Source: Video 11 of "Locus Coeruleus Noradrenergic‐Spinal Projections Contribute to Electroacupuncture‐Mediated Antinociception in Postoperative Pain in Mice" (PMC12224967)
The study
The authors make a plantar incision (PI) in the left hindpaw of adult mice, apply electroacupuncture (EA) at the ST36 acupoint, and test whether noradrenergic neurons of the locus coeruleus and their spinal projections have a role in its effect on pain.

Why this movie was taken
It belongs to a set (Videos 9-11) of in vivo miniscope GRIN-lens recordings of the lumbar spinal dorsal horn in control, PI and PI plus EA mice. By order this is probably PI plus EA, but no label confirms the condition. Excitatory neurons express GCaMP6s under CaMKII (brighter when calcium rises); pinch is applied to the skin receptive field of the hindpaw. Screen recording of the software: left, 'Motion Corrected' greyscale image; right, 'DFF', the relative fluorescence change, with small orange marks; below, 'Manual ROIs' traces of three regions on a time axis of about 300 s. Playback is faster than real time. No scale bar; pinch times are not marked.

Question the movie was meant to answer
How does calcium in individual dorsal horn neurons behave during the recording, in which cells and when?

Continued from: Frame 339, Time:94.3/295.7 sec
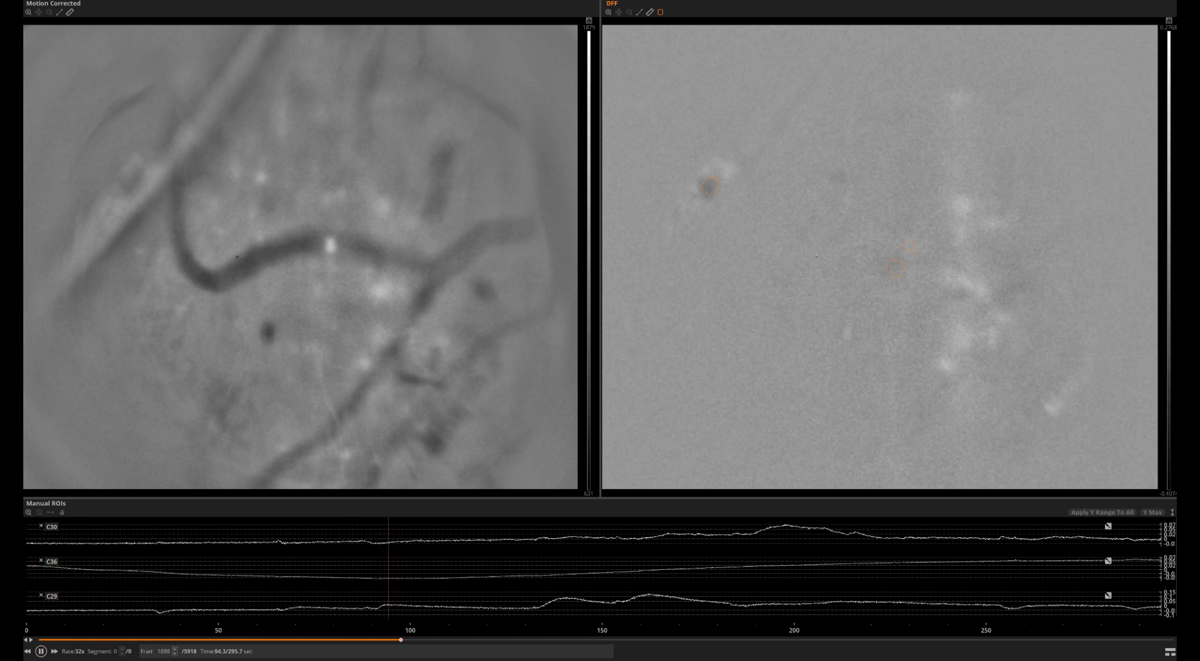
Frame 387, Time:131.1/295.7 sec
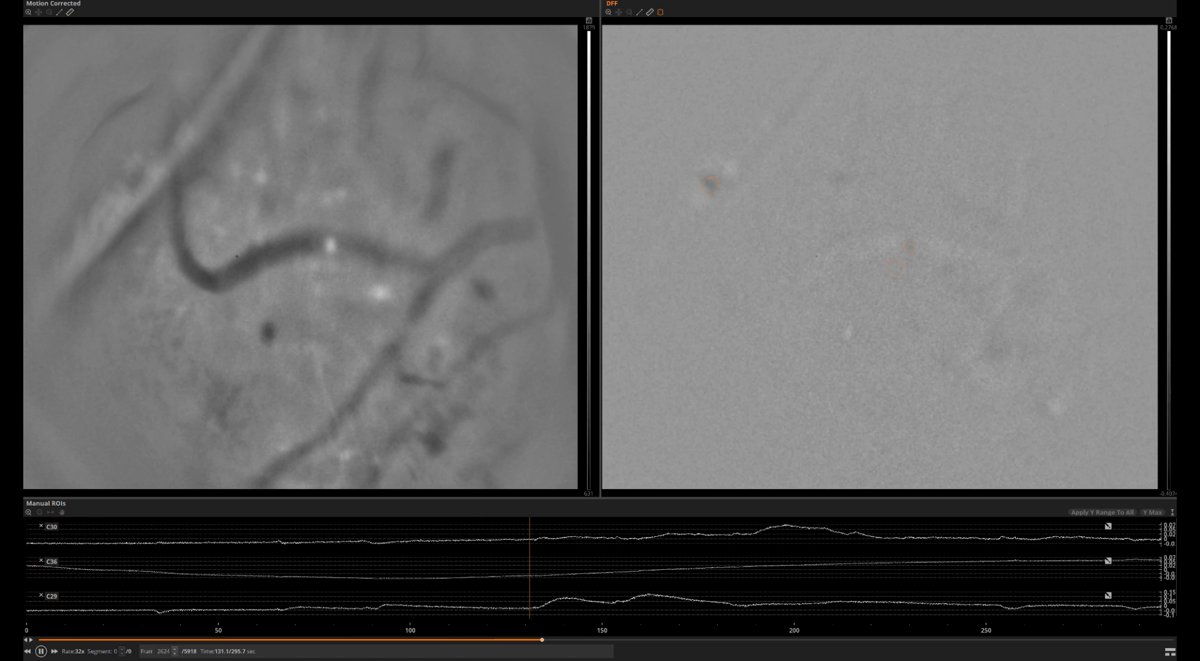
The neurons recruited by the third burst return to rest, and the dorsal horn stays mostly quiet for about half a minute. Compact spots on both sides of the crossing vessel that still held GCaMP6s signal at 94.3 s are gone or very weak by about 102 s, while vessel edges remain similarly sharp, which supports calcium clearance from those cells rather than defocus.

The marked cell on the vessel fades much more slowly, from reference level at 96 s to about −2% by 104 s and −4% by 130 s, and C29 sinks with it. Such a tail outlasts ordinary GCaMP6s decay, so sparse spiking or weak drive probably continued. Its neighbour creeps up by about 2% over the same period, too gradually to separate calcium from slow drift.

One small elongated spot just above the crossing vessel brightens weakly around 125 s and fades by 131.1 s, perhaps a few spikes in one cell.

The bursts so far began near 35, 65 and 90 s, a spacing that could reflect repeated pinches, but no further strip appears in the following 40 s.

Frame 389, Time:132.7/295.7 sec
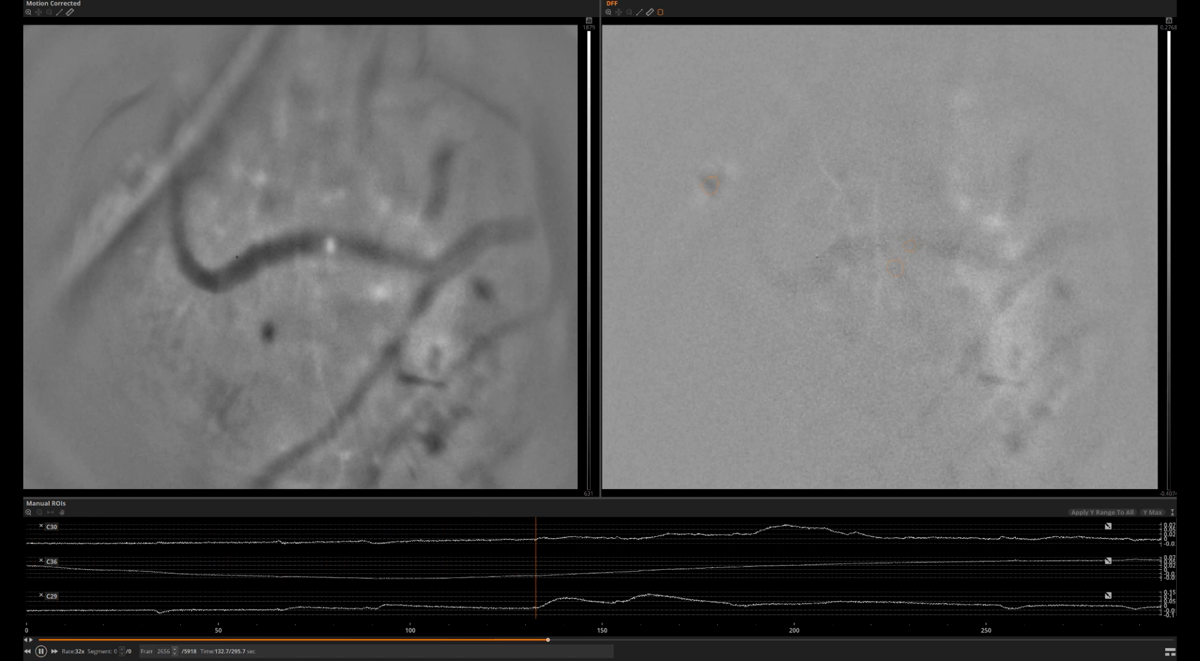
A fourth burst starts in the dorsal horn, in a strip running through the vessel branch point. Within 1.6 s the GCaMP6s signal rises in compact spots just above the crossing vessel, probably cell bodies, and more diffusely in the tissue between the branches below it. The same spots above the vessel brightened in the second and third bursts, so these neurons follow one input repeatedly. Two thin straight processes farther along the vessel also brighten faintly; they may be dendrites or axons carrying calcium, though a small change of focus could reveal them too.

The brightening reaches the vessel-rich patch, which had stayed dim, so its neurons were quiet rather than unresponsive. The vessels darken where adjoining tissue glows, as before. Such a localised rise in cells that responded earlier favours synaptic drive over movement.

This onset comes about 42 s after the third burst, compared with 31 and 25 s between the earlier ones, so the spacing is irregular; pinch remains possible. The two central marked cells stay outside the strip and have not yet risen.

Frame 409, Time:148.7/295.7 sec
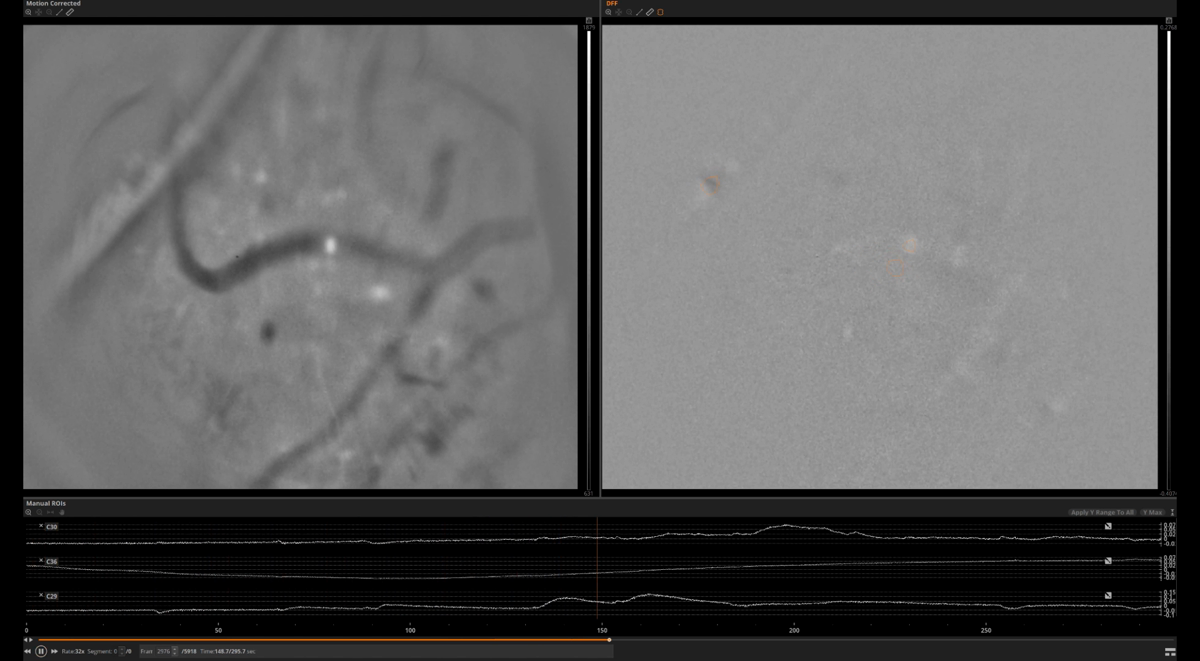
The fourth burst passes from brief, diffuse input to longer activity in a few neurons, including the marked cell on the crossing vessel. The diffuse GCaMP6s signal near the branch point fades within a few seconds, while this cell climbs from about −3% at 133 s to 7% by 141–144 s and is half-way down by 148.7 s. C29 follows the same schedule, so it is this cell's trace. The cell also stepped up after the second and third bursts, each time as the strip faded, but this response is two to four times larger.

The vessels' darkening has largely gone by 138 s, so a focus shift cannot explain the cell's response. It peaks seven to ten seconds after the strip, so repeated spiking or lingering synaptic drive probably maintains it, perhaps an after-discharge.

A compact spot below the branch point also stays active until about 143 s, with a thin process reaching toward the marked cell, possibly its dendrite or axon; no connection is shown. The neighbouring marked region rises by only about 1%. Pinch remains unproven.

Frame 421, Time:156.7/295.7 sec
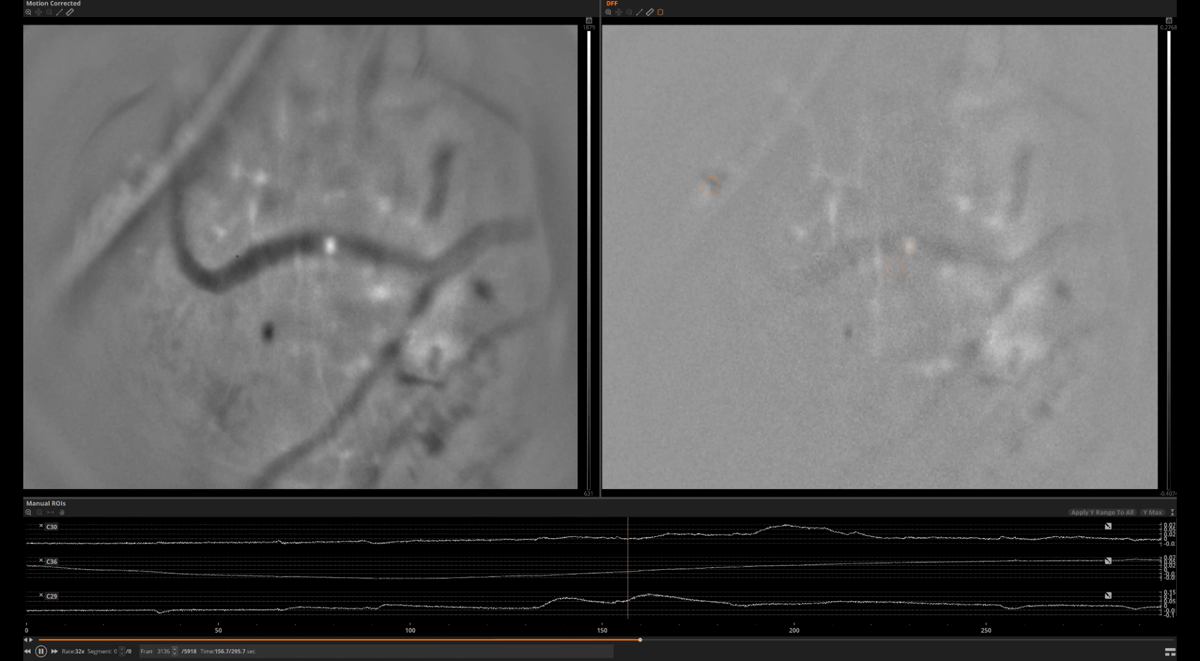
A fifth burst begins in the dorsal horn, and its activity is the most widely spread so far. Activity stays low until about 152 s. At about 153.5 s GCaMP6s signal rises faintly in long diffuse bands, one of them in the place of the first burst's strip, and in the vessel-rich patch; over the next three seconds distinct structures emerge. Compact spots appear on both sides of the crossing vessel, with branched, probably dendritic processes above its curve and a thin straight process crossing it. This order fits synaptic input loading the neuropil before more cells fire. The fourth burst's zone is included again, but groups nearer the vessel's curve join, so the input reaches more of the map, although no larger an area lights up than in earlier bursts.

The marked cell on the vessel had fallen to about 2% by 152 s and rises to 5% by 156.7 s as C29 climbs. Its renewed response alongside the burst favours shared input over a purely private after-discharge. Its neighbour stays near reference.

The vessels darken beside glowing tissue, as before. Pinch is plausible but unmarked.

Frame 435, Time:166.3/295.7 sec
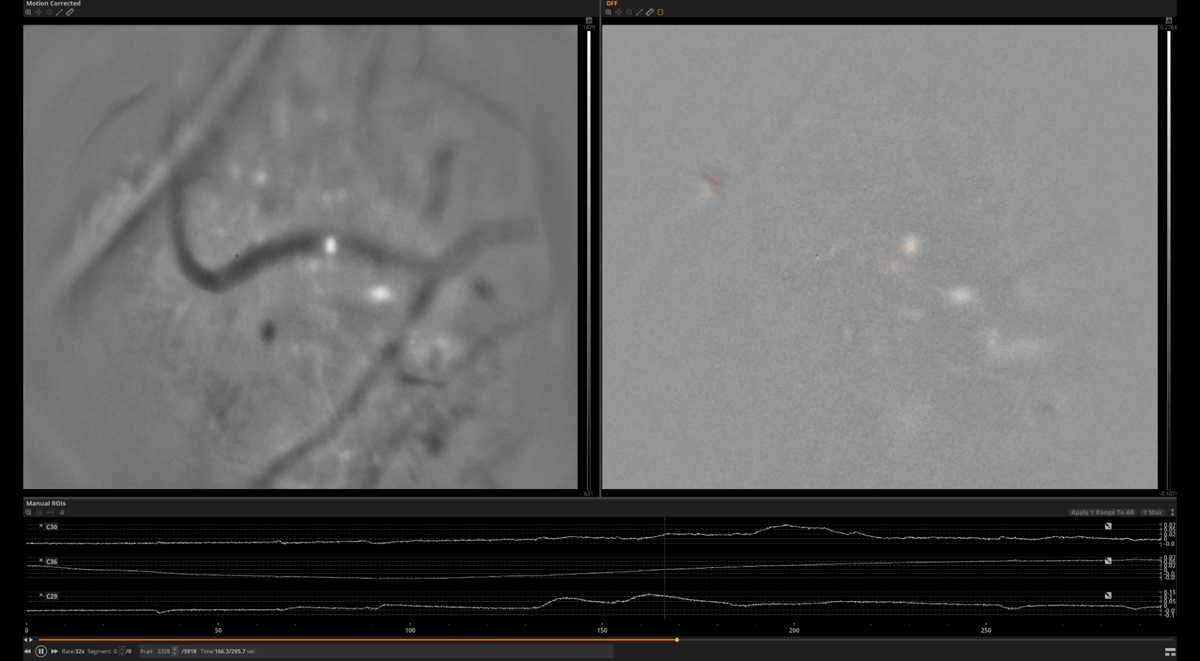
The fifth burst ends as a broad event and leaves prolonged activity in a few neurons. The diffuse bands and probable dendrites lose most of their GCaMP6s signal by about 161.5 s, while the vessel-rich patch fades more slowly, taking over ten seconds to lose half. The marked cell on the crossing vessel keeps brightening to about 11% at 160–165 s, in step with C29's peak, and is still bright at 166.3 s. This repeats the sequence after the fourth burst.

Other cells respond later. A small spot below the vessel brightens near 161–165 s. The bright cell below the vessel rises to only about 3% with the burst, then climbs from about 164 s to 9% by 166.3 s. The marked neighbour leaves reference at about 163 s and reaches nearly 3%, as C30 takes its first step. The vessels have returned close to reference and these cells rise at slightly different times, so real calcium entry fits better than a focus shift. Recurrent excitation or loosened inhibition could delay their firing, but separate input is equally possible.

No pinch timing can be assigned.

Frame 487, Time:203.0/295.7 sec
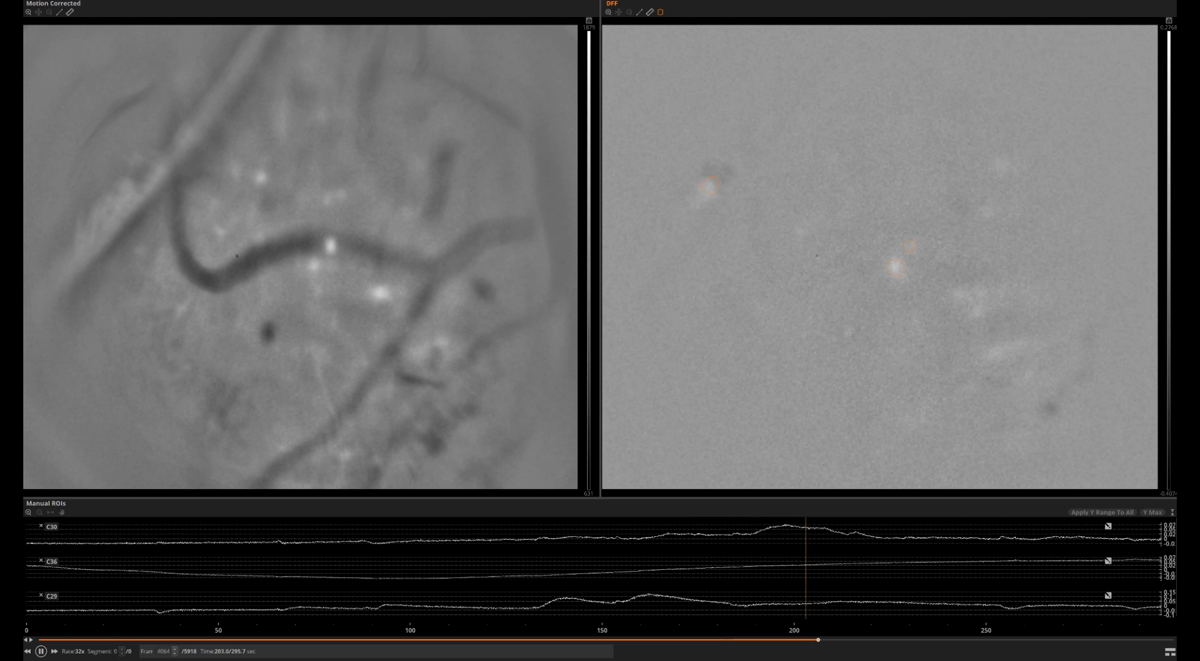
Prolonged activity moves here to a different neuron, the marked neighbour just below the crossing vessel. The previous responses wind down first: the marked cell on the vessel and the bright cell below it lose about two thirds of their GCaMP6s signal by 178 s. The neighbour, in contrast, holds a plateau of about 3% from 168 s.

A sixth burst begins near 184 s as faint diffuse bands, one in the place of the first strip, and by 186 s becomes patchy around the branch point. The compact cells there that followed earlier bursts rise again by about 6–8% and decay within seconds, so this is neural activity, though weaker than before. The vessels darken with it as they did before.

As the burst clears, the neighbour climbs from about 2% at 189 s to 9% near 199 s and is still at 7–8% at 203.0 s, now a distinct cell body in the tissue image, with C30 following. The vessel-rich patch fades slowly, and a small spot below the vessel brightens near 193–200 s. The cell on the vessel stays near reference, which argues against a shared focus shift. Similar bursts thus leave different cells active. Pinch remains unproven.

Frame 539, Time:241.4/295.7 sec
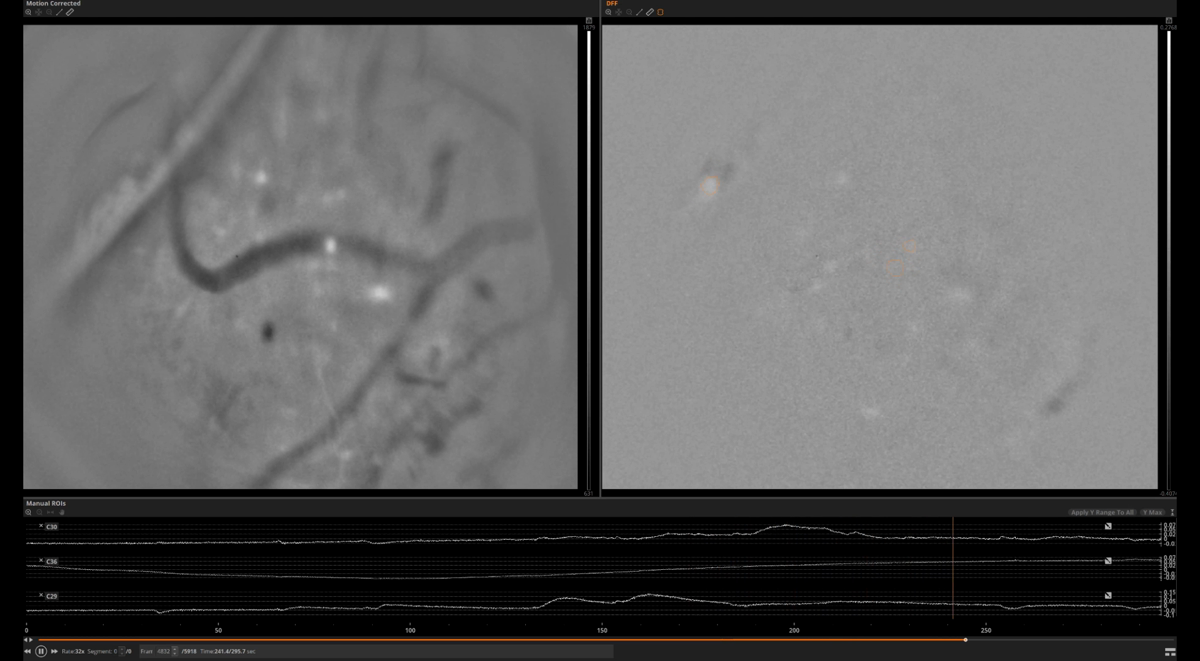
The prolonged activity passes from the marked neighbour to the bright cell below the crossing vessel. The neighbour's GCaMP6s signal falls from 8% at 208 s to about 3% by 214 s, rebounds briefly to 5% at 216 s and reaches reference by 222 s, as C30 does; its cell body is then no longer distinct. The bright cell climbs from about 211 s to 9% at 214 s, is still strong near 230 s, and fades by 241.4 s. The cell on the vessel rises with it by about 3%, giving C29's low plateau. Such opposite changes in adjacent cells argue against a focus shift. Mutual inhibition through local interneurons is possible, but independent inputs would look the same.

At 216–218 s a weak broad episode passes: the crossing vessel darkens, the tissue glows faintly, and cells that followed the earlier bursts rise by only 1–2%. The bright cell's rise precedes it, so its prolonged activity may not need a burst.

The vessel-rich patch quietens, while a small spot farther below brightens from about 210 s and persists. A stretch of vessel beyond the branch point keeps darkening slowly, as it has done for much of the recording, which suggests drift. No pinch response can be identified.

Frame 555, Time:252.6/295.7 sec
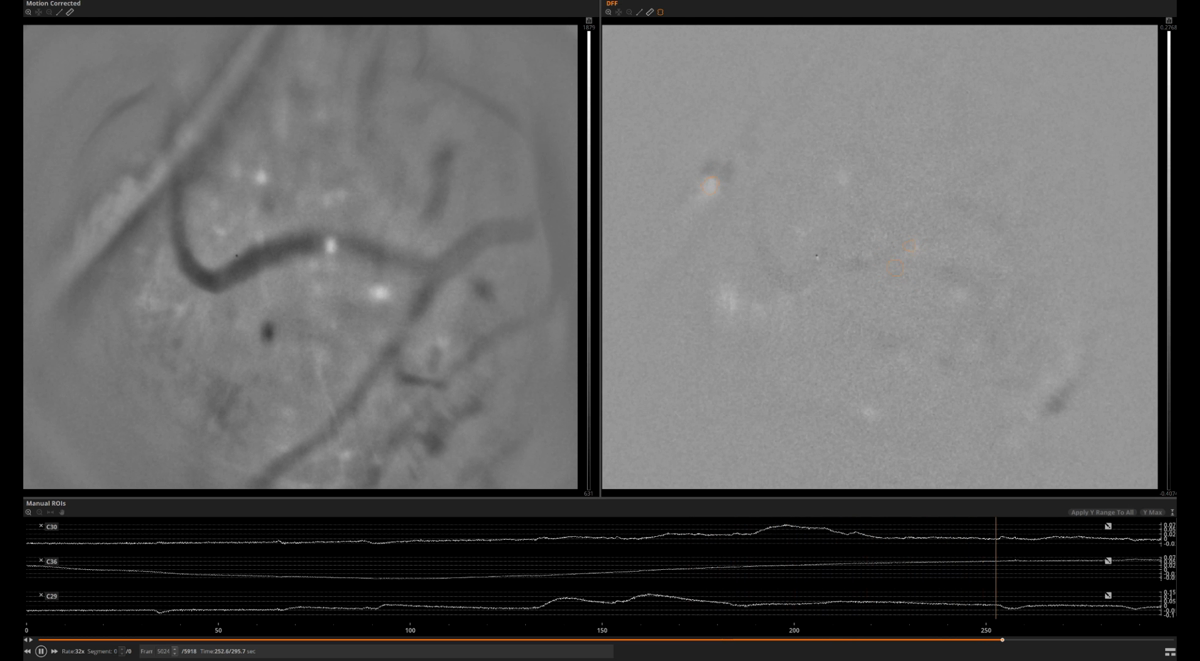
A new group of neurons switches on in the outer side of the crossing vessel's bend, in tissue that had been quiet throughout. Near 248 s the patch is at its old level; it rises by about 2.5% at 250 s and nearly 6% by 251 s, and it holds that level at 252.6 s with a bright core and diffuse halo reaching toward the bend. Fine spots there also stand out more in the tissue image. The core probably contains several cell bodies, and the halo their dendrites or out-of-focus neighbours. A local volley of synaptic input would suit this compact onset, perhaps from a different part of the receptive field.

The vessel's curve darkens only faintly and other cells do not brighten with the patch, so a general depth shift explains it poorly, although a small local displacement is not excluded. The bright cell below the vessel is only weakly active, and the small spot farther below stays bright. C30 is nearly flat and C29 is sinking slowly from its low plateau, so neither central marked cell joins so far. Pinch is possible but unmarked.

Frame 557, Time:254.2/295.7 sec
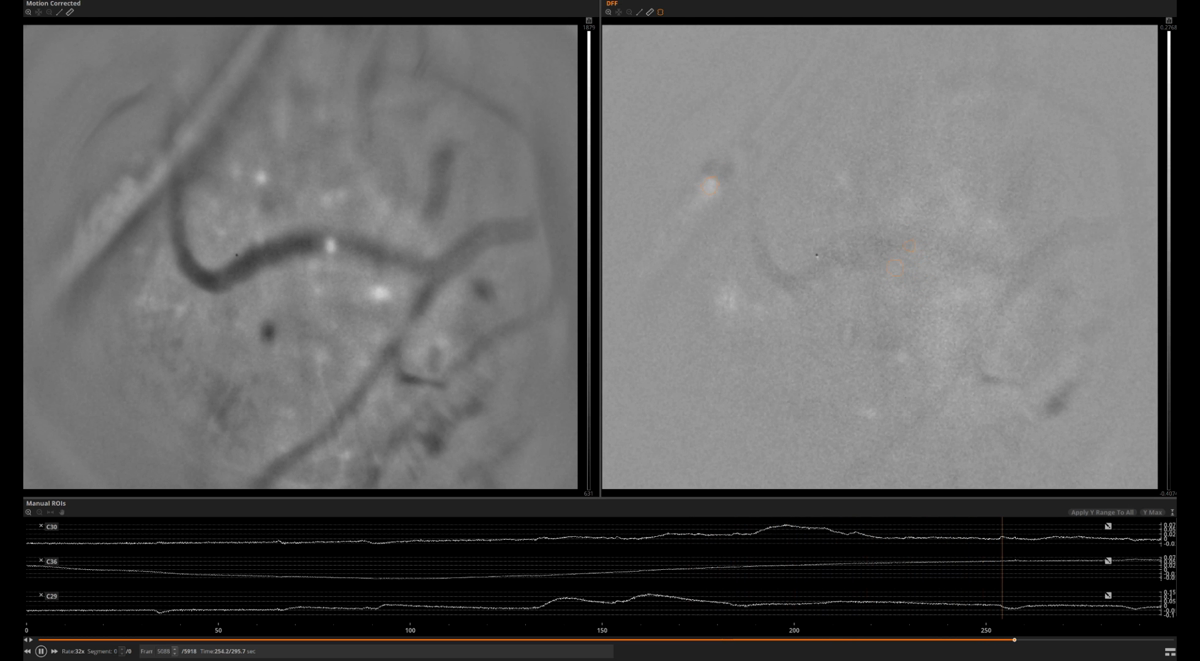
A seventh broad episode begins in the dorsal horn, carried at its onset more by diffuse neuropil than by individual cell bodies. Within 1.6 s GCaMP6s signal rises weakly on both sides of the crossing vessel, most evenly in the tissue below it toward the branch point. The places of cells that followed earlier bursts rise too, by about 5%, but they hardly stand out from the glow yet. A synaptic volley loading dendrites and axons with calcium would look like this, and the zone overlaps that of earlier bursts.

The crossing vessel, its curve and a small vessel beyond the branch point darken together, as vessels silhouetted by glowing tissue should. A pale streak along the large vessel beside the third marked region suggests that the cord may also have moved slightly.

The newly active group outside the vessel's bend stays bright but does not strengthen. It switched on seconds earlier, so it probably received separate input. Neither central marked cell joins: C30 has only a tiny blip, and C29 begins a dip that the darkening vessel around its cell explains. Pinch remains possible but unproven.

